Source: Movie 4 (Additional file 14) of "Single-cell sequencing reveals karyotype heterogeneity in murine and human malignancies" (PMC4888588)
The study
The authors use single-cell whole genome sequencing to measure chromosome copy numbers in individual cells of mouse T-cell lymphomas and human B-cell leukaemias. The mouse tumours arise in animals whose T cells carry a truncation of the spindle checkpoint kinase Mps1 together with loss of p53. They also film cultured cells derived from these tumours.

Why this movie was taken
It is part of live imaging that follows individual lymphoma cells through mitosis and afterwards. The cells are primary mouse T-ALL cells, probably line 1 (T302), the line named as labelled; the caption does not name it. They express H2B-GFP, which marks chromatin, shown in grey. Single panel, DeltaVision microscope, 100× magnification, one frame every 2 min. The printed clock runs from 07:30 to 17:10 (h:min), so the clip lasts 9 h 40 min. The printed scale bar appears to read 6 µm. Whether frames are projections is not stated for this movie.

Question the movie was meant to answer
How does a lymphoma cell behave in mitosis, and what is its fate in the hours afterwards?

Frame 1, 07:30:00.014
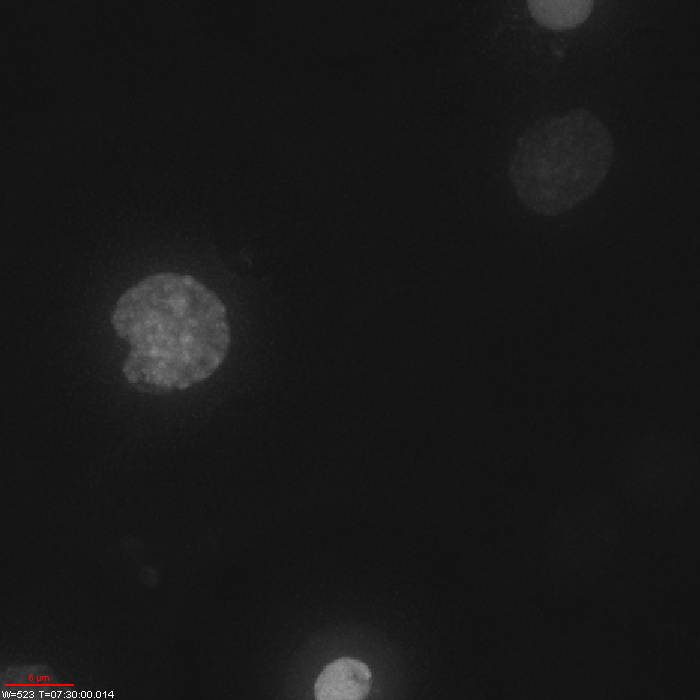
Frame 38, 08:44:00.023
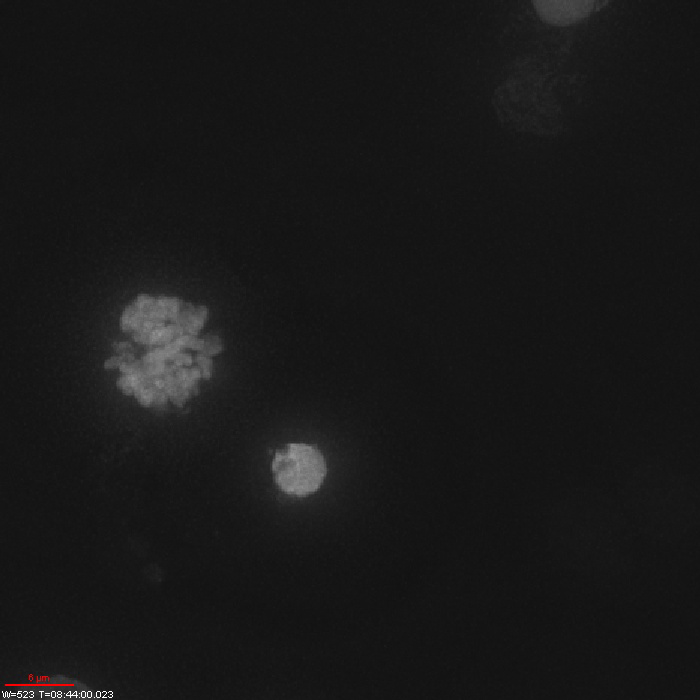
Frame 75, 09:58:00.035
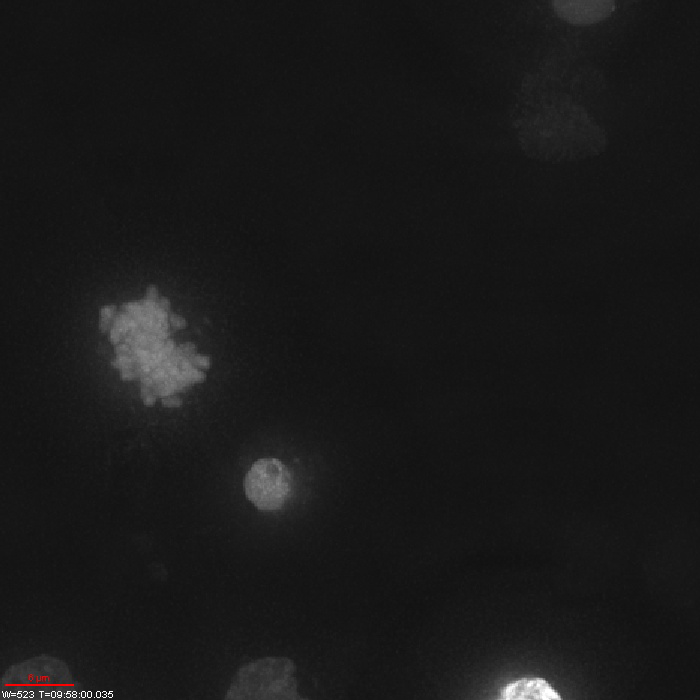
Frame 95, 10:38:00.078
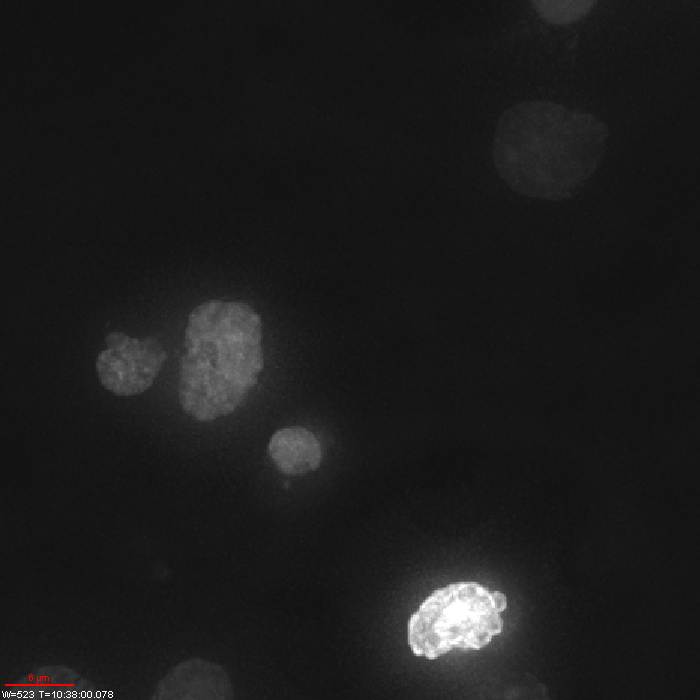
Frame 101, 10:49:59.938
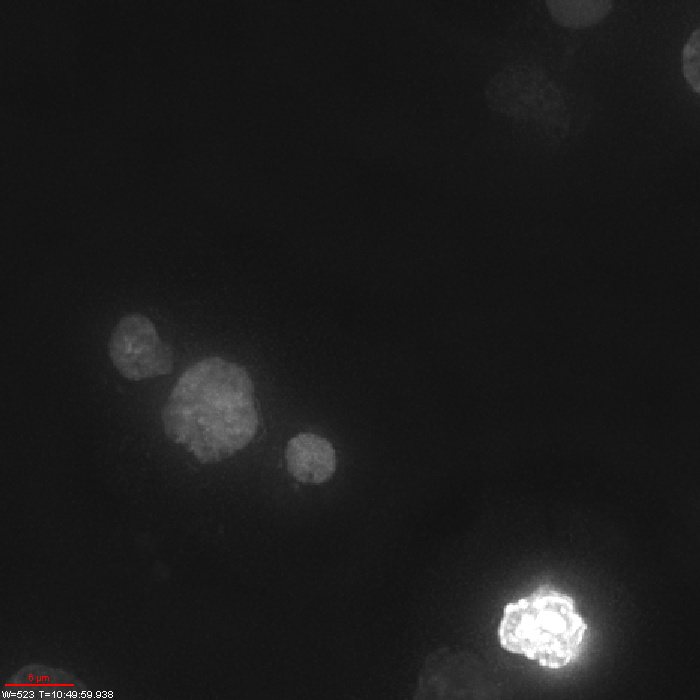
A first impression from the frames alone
About two hours in mitosis despite truncated Mps1, followed by three groups and two very unequal nuclei. Seen: chromosomes stay condensed without a clear sister split from about 08:20 to 09:58, pass through a V and three groups, and form two nuclei with about fourfold different H2B-GFP. Known: strong loss of Mps1 activity usually shortens mitosis. Inference: either residual checkpoint signalling survives in this cell, or exit is slow for another reason such as cohesion fatigue, spindle failure or light damage. A delay that still ends in gross imbalance separates having a delay from having an effective checkpoint. One cell cannot establish this.

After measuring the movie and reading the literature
Slow three-lobed mitosis ends in one binucleate cell
One filmed lymphoma cell spent about two hours with condensed chromosomes, formed three poorly separated clumps, and rebuilt two nuclei holding about 80% and 20% of the chromatin that came back side by side before it died about seven hours later; why it was slow was not tested, and the authors already show this cell as tetraploidisation followed by death.

First, what could not be tested: there is no spindle, centrosome or membrane label, no Mps1 inhibitor, no low-light control and no complete normal mitosis in these files. The cause of the long mitosis is therefore open, and everything below rests on one cell (1 of 1 followed through a whole mitosis).

The observation is real. The central lymphoma cell loses its smooth nuclear outline at frames 21-22 (08:10-08:12). Separate condensed chromosomes persist to frame 73. After a compact V the mass becomes three joined lobes from frames 79-81, about 116 minutes after breakdown. The clock agrees and no frames are duplicated.

No frame shows two parallel sister sets, although a sister film at 1-minute sampling captures such a split. Two nuclei form with 3.8-4.75-fold different H2B-GFP; the other rendering of this cell is noisier, 3.4-6.5. Two other cells give 1.0-1.13 and 1.4-1.75. The chromatin total is conserved only to about 20%, with dips when the cell is overlapped or out of focus.

One correction: the nuclei are apart for only about 30 minutes, then stay pressed together until the chromatin collapses at 16:46-17:00. A single binucleate cell is inferred. The authors agree on the outcome, captioning it tetraploidisation followed by death, within their 4-11 h window. Additional file 12 is the same cell, so it is no replicate.

The best explanation, at about 60%, is a multipolar mitosis that exited without proper sister separation and failed to divide. The nearest opened paper, PMC2289843, filmed such mitoses with metaphase averaging 91 minutes (16-220) against 34 in bipolar cells, unclear pole separation and unequal DNA. Two hours is within that range. Against it, three lobes ended in only two nuclei, and no furrow could be seen.

Residual checkpoint signalling is plausible, because the source describes truncation or partial abrogation and not complete loss. Against it, a partly active Mps1 mutant elsewhere let cells enter anaphase with misaligned chromosomes. Light stress, and a mother that was already near-tetraploid, also remain open.

Figure 4 and the imaging text give error classes and fates, but I found no mitotic duration, multipolarity or uneven split. What is left is a modest re-reading of one published example of a known phenomenon.

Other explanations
1. Light stress or a sick culture. For: 2-min imaging for hours; 20% of cells without visible mitotic errors also died in the authors' experiment (n = 10). Against: several neighbours persist to the end of the clip. No low-light control. About 15% as main cause.
2. Cohesion fatigue on a bipolar spindle. For: long metaphase. Against: no scattered single chromatids seen up to frame 73, though resolution would miss a few. About 8%.
3. Mitotic slippage without anaphase movement. For: no resolved sister separation. Against: three lobes form and about a fifth of the chromatin leaves the main mass. About 12%; overlaps with the best reading because multipolar exit can itself be slippage.
4. Mother already near-tetraploid with extra centrosomes: an upstream cause, not an alternative. For: about 8 of 35 line-1 counts at roughly 84-102 chromosomes, my reading of Fig. 4c; mother nucleus 84-96 µm2 against roughly 42-62 µm2 for most measured interphase neighbours. Against: late G2 alone enlarges the nucleus, and line assignment of this cell is only probable. Undecided, about 40%.
5. Artefact of splice, duplicate frames or clock: rejected.

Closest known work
Nearest: PMC2289843 (opened). Same: H2B-GFP multipolar mitoses with prolonged metaphase, exit without clear pole separation, unequal DNA, checkpoint slippage. Differs: human HEK293/WiT49, 12 multipolar and 10 bipolar cells, fixed-cell spindle markers, no Mps1 lesion. Left as new: only one further example, without spindle label, in an Mps1-truncated mouse lymphoma.
PMC4888588 (source, opened): same cell, labelled tetraploidisation then death; no timing or imbalance found.
PMC2408436 (opened): less active Mps1 mutant in U2OS gives a weakened, not absent, checkpoint. Points against a long delay: those cells enter anaphase despite misaligned chromosomes.
PMC3208627 (opened): multipolar mitosis rises in tetraploid p53-null mouse fibroblasts; but cell death there was low (2-4%), unlike here.
PMC6119859 (opened): review separating Mps1 kinetochore-binding and kinase regions; background.
PMC7794249 (opened): acute Mps1 truncation in mice; no mitotic timing in passages read.
PMC11296703 (search abstract only): MPS1-dependent delay in acentrosomal cells.
The original Mps1-truncation lymphoma paper (ref. 15) was not found; whether it reports timing is unchecked.

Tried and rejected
Splice, duplicates, clock error: none. Segmentation bias as cause of the 4:1 ratio: control gives 1.0-1.13. Lost chromatin as cause: total conserved to about 20%. File 12 as replicate: same cell. Normal mitotic duration from files 11 and 13: left-censored. Ploidy from nuclear area: not decisive. Furrow or cell edge at high gain: glare, uninformative.

